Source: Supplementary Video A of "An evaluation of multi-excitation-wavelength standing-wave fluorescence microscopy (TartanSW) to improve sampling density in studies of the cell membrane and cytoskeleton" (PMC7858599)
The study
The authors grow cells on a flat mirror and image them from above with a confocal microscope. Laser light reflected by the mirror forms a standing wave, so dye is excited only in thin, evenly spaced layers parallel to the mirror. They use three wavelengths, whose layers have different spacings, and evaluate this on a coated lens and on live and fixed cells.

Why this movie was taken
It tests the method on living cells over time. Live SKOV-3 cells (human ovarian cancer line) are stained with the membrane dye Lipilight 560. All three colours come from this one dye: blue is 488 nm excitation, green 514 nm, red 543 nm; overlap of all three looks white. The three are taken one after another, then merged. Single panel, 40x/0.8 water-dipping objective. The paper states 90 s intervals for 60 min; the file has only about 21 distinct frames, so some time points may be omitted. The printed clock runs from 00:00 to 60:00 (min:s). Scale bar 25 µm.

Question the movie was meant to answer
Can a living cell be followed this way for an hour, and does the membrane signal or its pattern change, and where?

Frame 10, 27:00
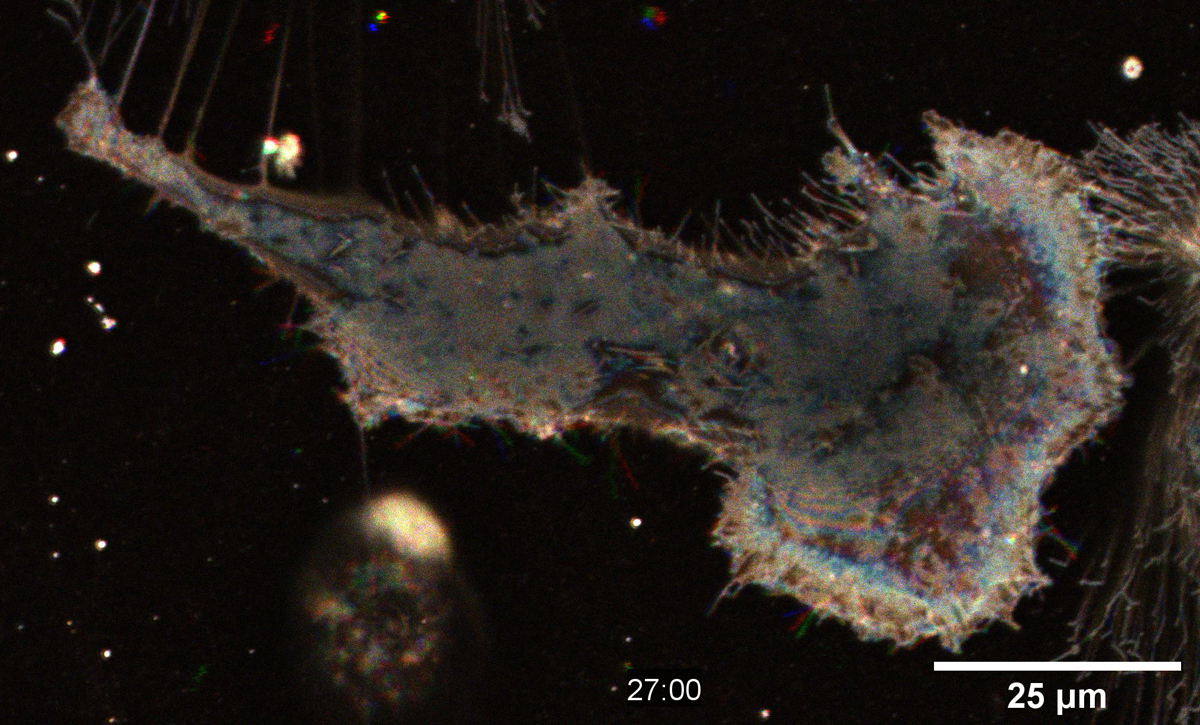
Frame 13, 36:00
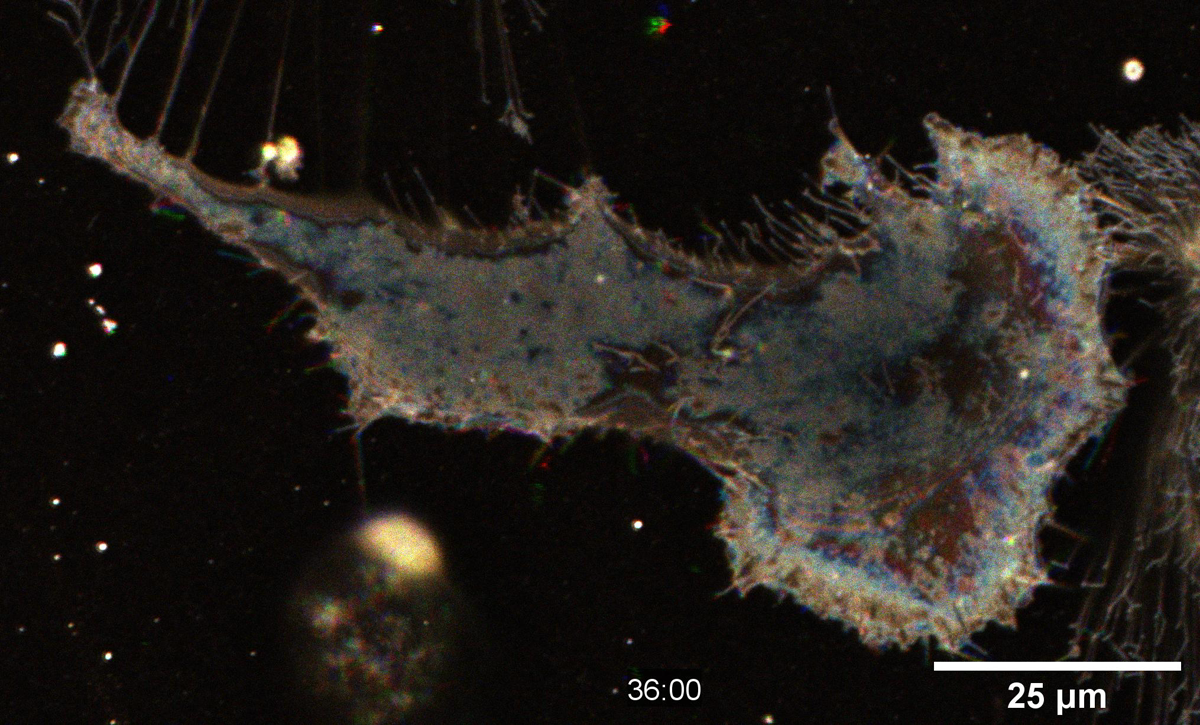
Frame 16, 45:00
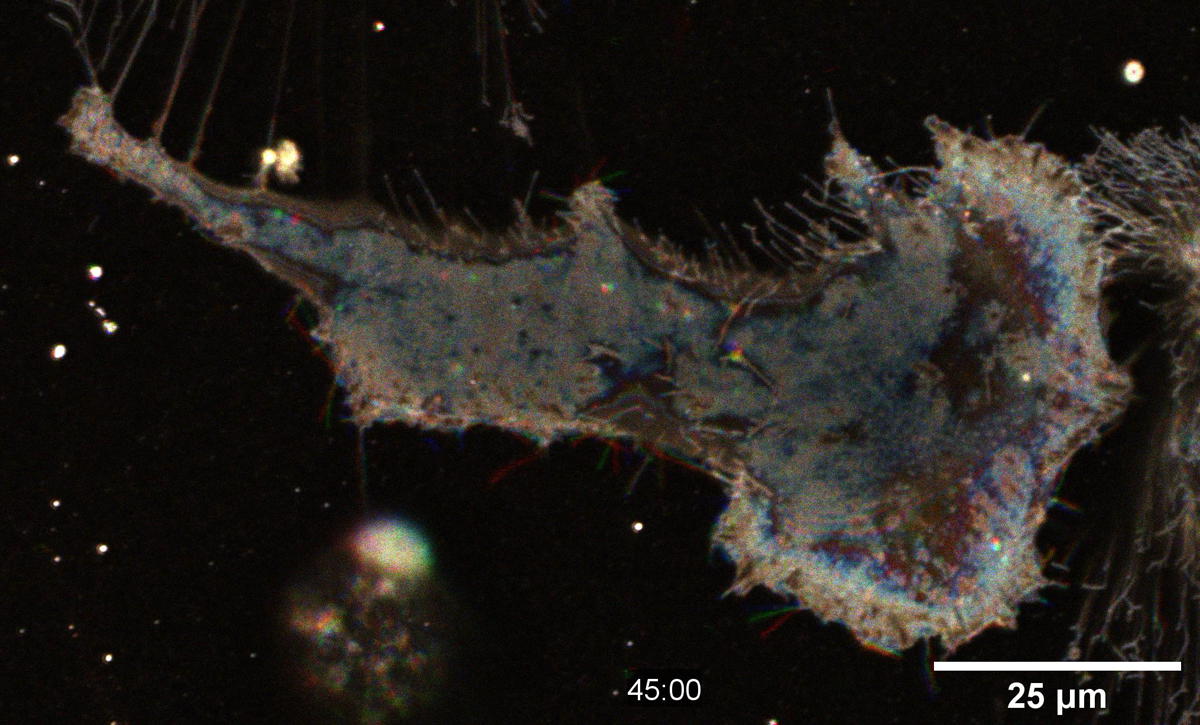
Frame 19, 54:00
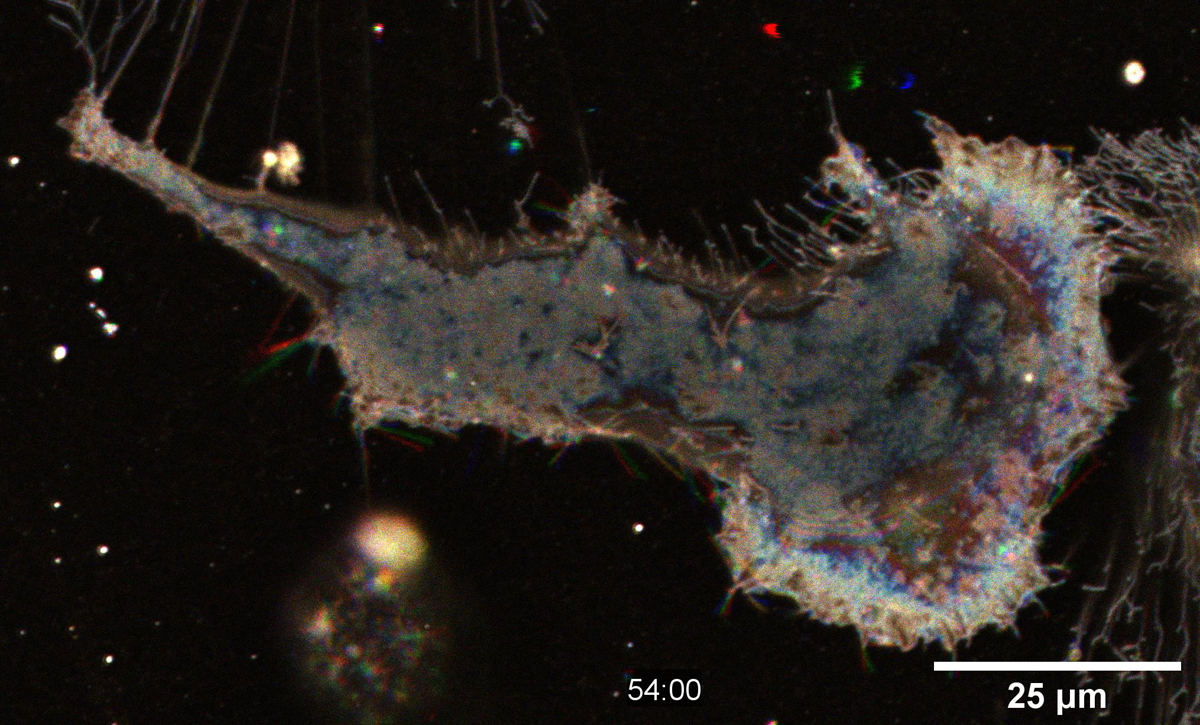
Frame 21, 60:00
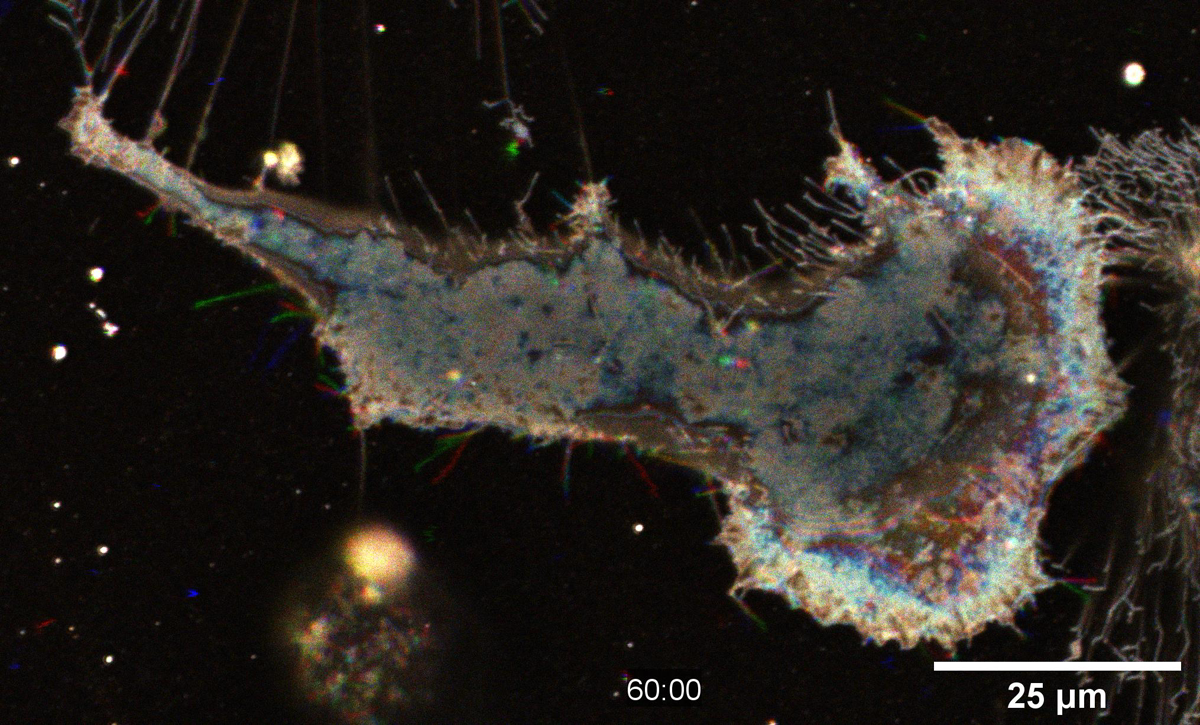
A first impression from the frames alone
Wavelength order across the dark borders may mean the 543-dominated patches lie closer to the mirror, not lifted. Seen: going from the even-toned sheet into a patch, the signal often seems to turn 488-rich, then dark, then 543-rich. During waist refilling the 488-rich tone leads and the even tone follows. Established: in a mirror standing wave the dark layer of shorter wavelengths lies nearer the mirror, so just below a shared dark zone 543 nm excitation wins and just above it 488 nm wins. Inference: for a single membrane, this order means height falls from sheet to patch. The patches would then be nearer the mirror, and refilling of the waist would be the ventral membrane rising. This reverses the lifting and resettling reading in my notes. It would also fit other cells in which the lamella makes closer contact than the cell body. Two overlapping membranes or unequal channel scaling could mimic the order, so the sign of the change is open but testable.

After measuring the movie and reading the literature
Colour order is real; height sign probably reversed
In one cell, the red channel dims before the blue one on the way from the even membrane sheet into dark-edged patches, but the cell's own contour fringes suggest red and blue are exchanged in this file, so the patches may be raised off the mirror rather than pressed onto it.

Not tested here: raw channels, independent height, and which membrane forms the patches. All numbers come from one cell in one movie.

The first reader saw the signal turn blue, then dark, then red from the even sheet into dark-edged patches, and inferred that the patches lie nearer the mirror. The order is real. Tracing borders on green and comparing red with blue, red reaches its minimum nearer the sheet in 26 of 27 profiles from six borders, 18 of them with intervals clear of zero and one clearly reversed. It is strong at the waist gap and the right of the strand-side band, weak at the left-central band, and not established at the crescent's inner edge. Blue leads during waist refilling. Registration is better than half a pixel, and border motion does not explain the order.

The height sign depends on which colour is which wavelength. Border profiles cannot decide: stated labels with a fall and exchanged labels with a rise fit equally.

The lamella's early fringes offer a calibration. A shorter wavelength must give more fringes over the same slope, yet blue gives fewer than red in frames 1-5 (ratio 0.84-0.95; synthetic 1.12 stated, 0.90 exchanged). Joint fits favour exchanged labels in 47 of 48 fits on frames 1-4, with a synthetic control recovering the true labels 4 of 4. Rim colours are the red-blue counterpart of the paper's lens. Against this, the Methods assign red to the longest wavelength, another fit set gave only 29 of 48, with frame 8 going 7 of 8 the other way, and fit quality is moderate. Red and blue are therefore probably, not certainly, exchanged in this file.

If so, a single membrane would rise by about one node from sheet to patch, and refilling would be settling: the lifting reading, not its reversal. But when I modelled a sheet that ends above or below a second sloping membrane, it fitted about as well. So lifting is favoured, not shown, and that it is the ventral membrane is inference.

The paper reports only edge brightening for this movie and says cell topology could not be reliably inferred. Related mirror methods measure membrane height; searches found no report of these patches. Video B cannot test them. Raw files with laser metadata would settle the labels; interference reflection or variable-angle imaging would settle the height.

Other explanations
1. Reader's reading: stated labels, patch nearer the mirror. For: Methods labels; falling fits R2 0.92-0.97. Against: stated labels lose 47/48 fringe fits and give the wrong frequency ratio. 0.12.
2. Two membranes: the sheet ends and a sloping second membrane shows behind it. Tested: with exchanged labels it fits as well as a single rise (waist 0.926 vs 0.929; upR 0.941 vs 0.943; upM 0.949 vs 0.936; upL 0.968 vs 0.939; lens 0.818 vs 0.838; strL 0.937 vs 0.955). Not excluded, though it has an extra term. 0.23.
3. Plain end or loss of sheet signal with no height change: waist 0.59, lens 0.57, upR 0.67, strL 0.80, upM 0.83, upL 0.87. Poor except perhaps left-central. 0.02.
4. Membrane touching the mirror: poor at borders with clear lag (waist residual 1.71 vs 0.23). 0.02.
5. Timing, misregistration or scaling: against by; minimum positions do not depend on linear gain. 0.03.

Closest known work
Nearest opened: PMC7858599 (source; same movie and colour-order idea, no analysis of these borders). PMC4258645 (opened, passages): standing-wave contour maps of red-cell membranes; describes the excitation-emission moire; no adherent-cell patches.
PMC10570291 (opened, passages): multi-angle mirror method for live-cell membrane height; no matching patches in passages read.
Abstract only: PMC5905920 (widefield standing-wave red cells), PMC4595625 (two-wavelength TIRF height), PMC10787898 (basal membrane height during HeLa de-adhesion by interference reflection).
Left as new: the measured red-first order at 5 of 6 borders of one cell, and the evidence that this file's red and blue are exchanged.

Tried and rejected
Manual fringe pairing and cross-correlation: ambiguous. Independent chirp fits: green locked to wrong fringe counts. Stated-label-only border model: favoured falling, later shown degenerate with exchanged/rising. A check label test (29/48 for exchange): reported as contrary evidence; it used 45 starts, a weaker 112-degree sector and later frames. Repeating frames 1-4 in the original sectors and window with more starts gave 47/48, so several things changed and the cause of the difference is not isolated. Absolute patch colour as height: rejected, normalisation arbitrary. Crescent inner border: no order. Video B: no comparable structure.

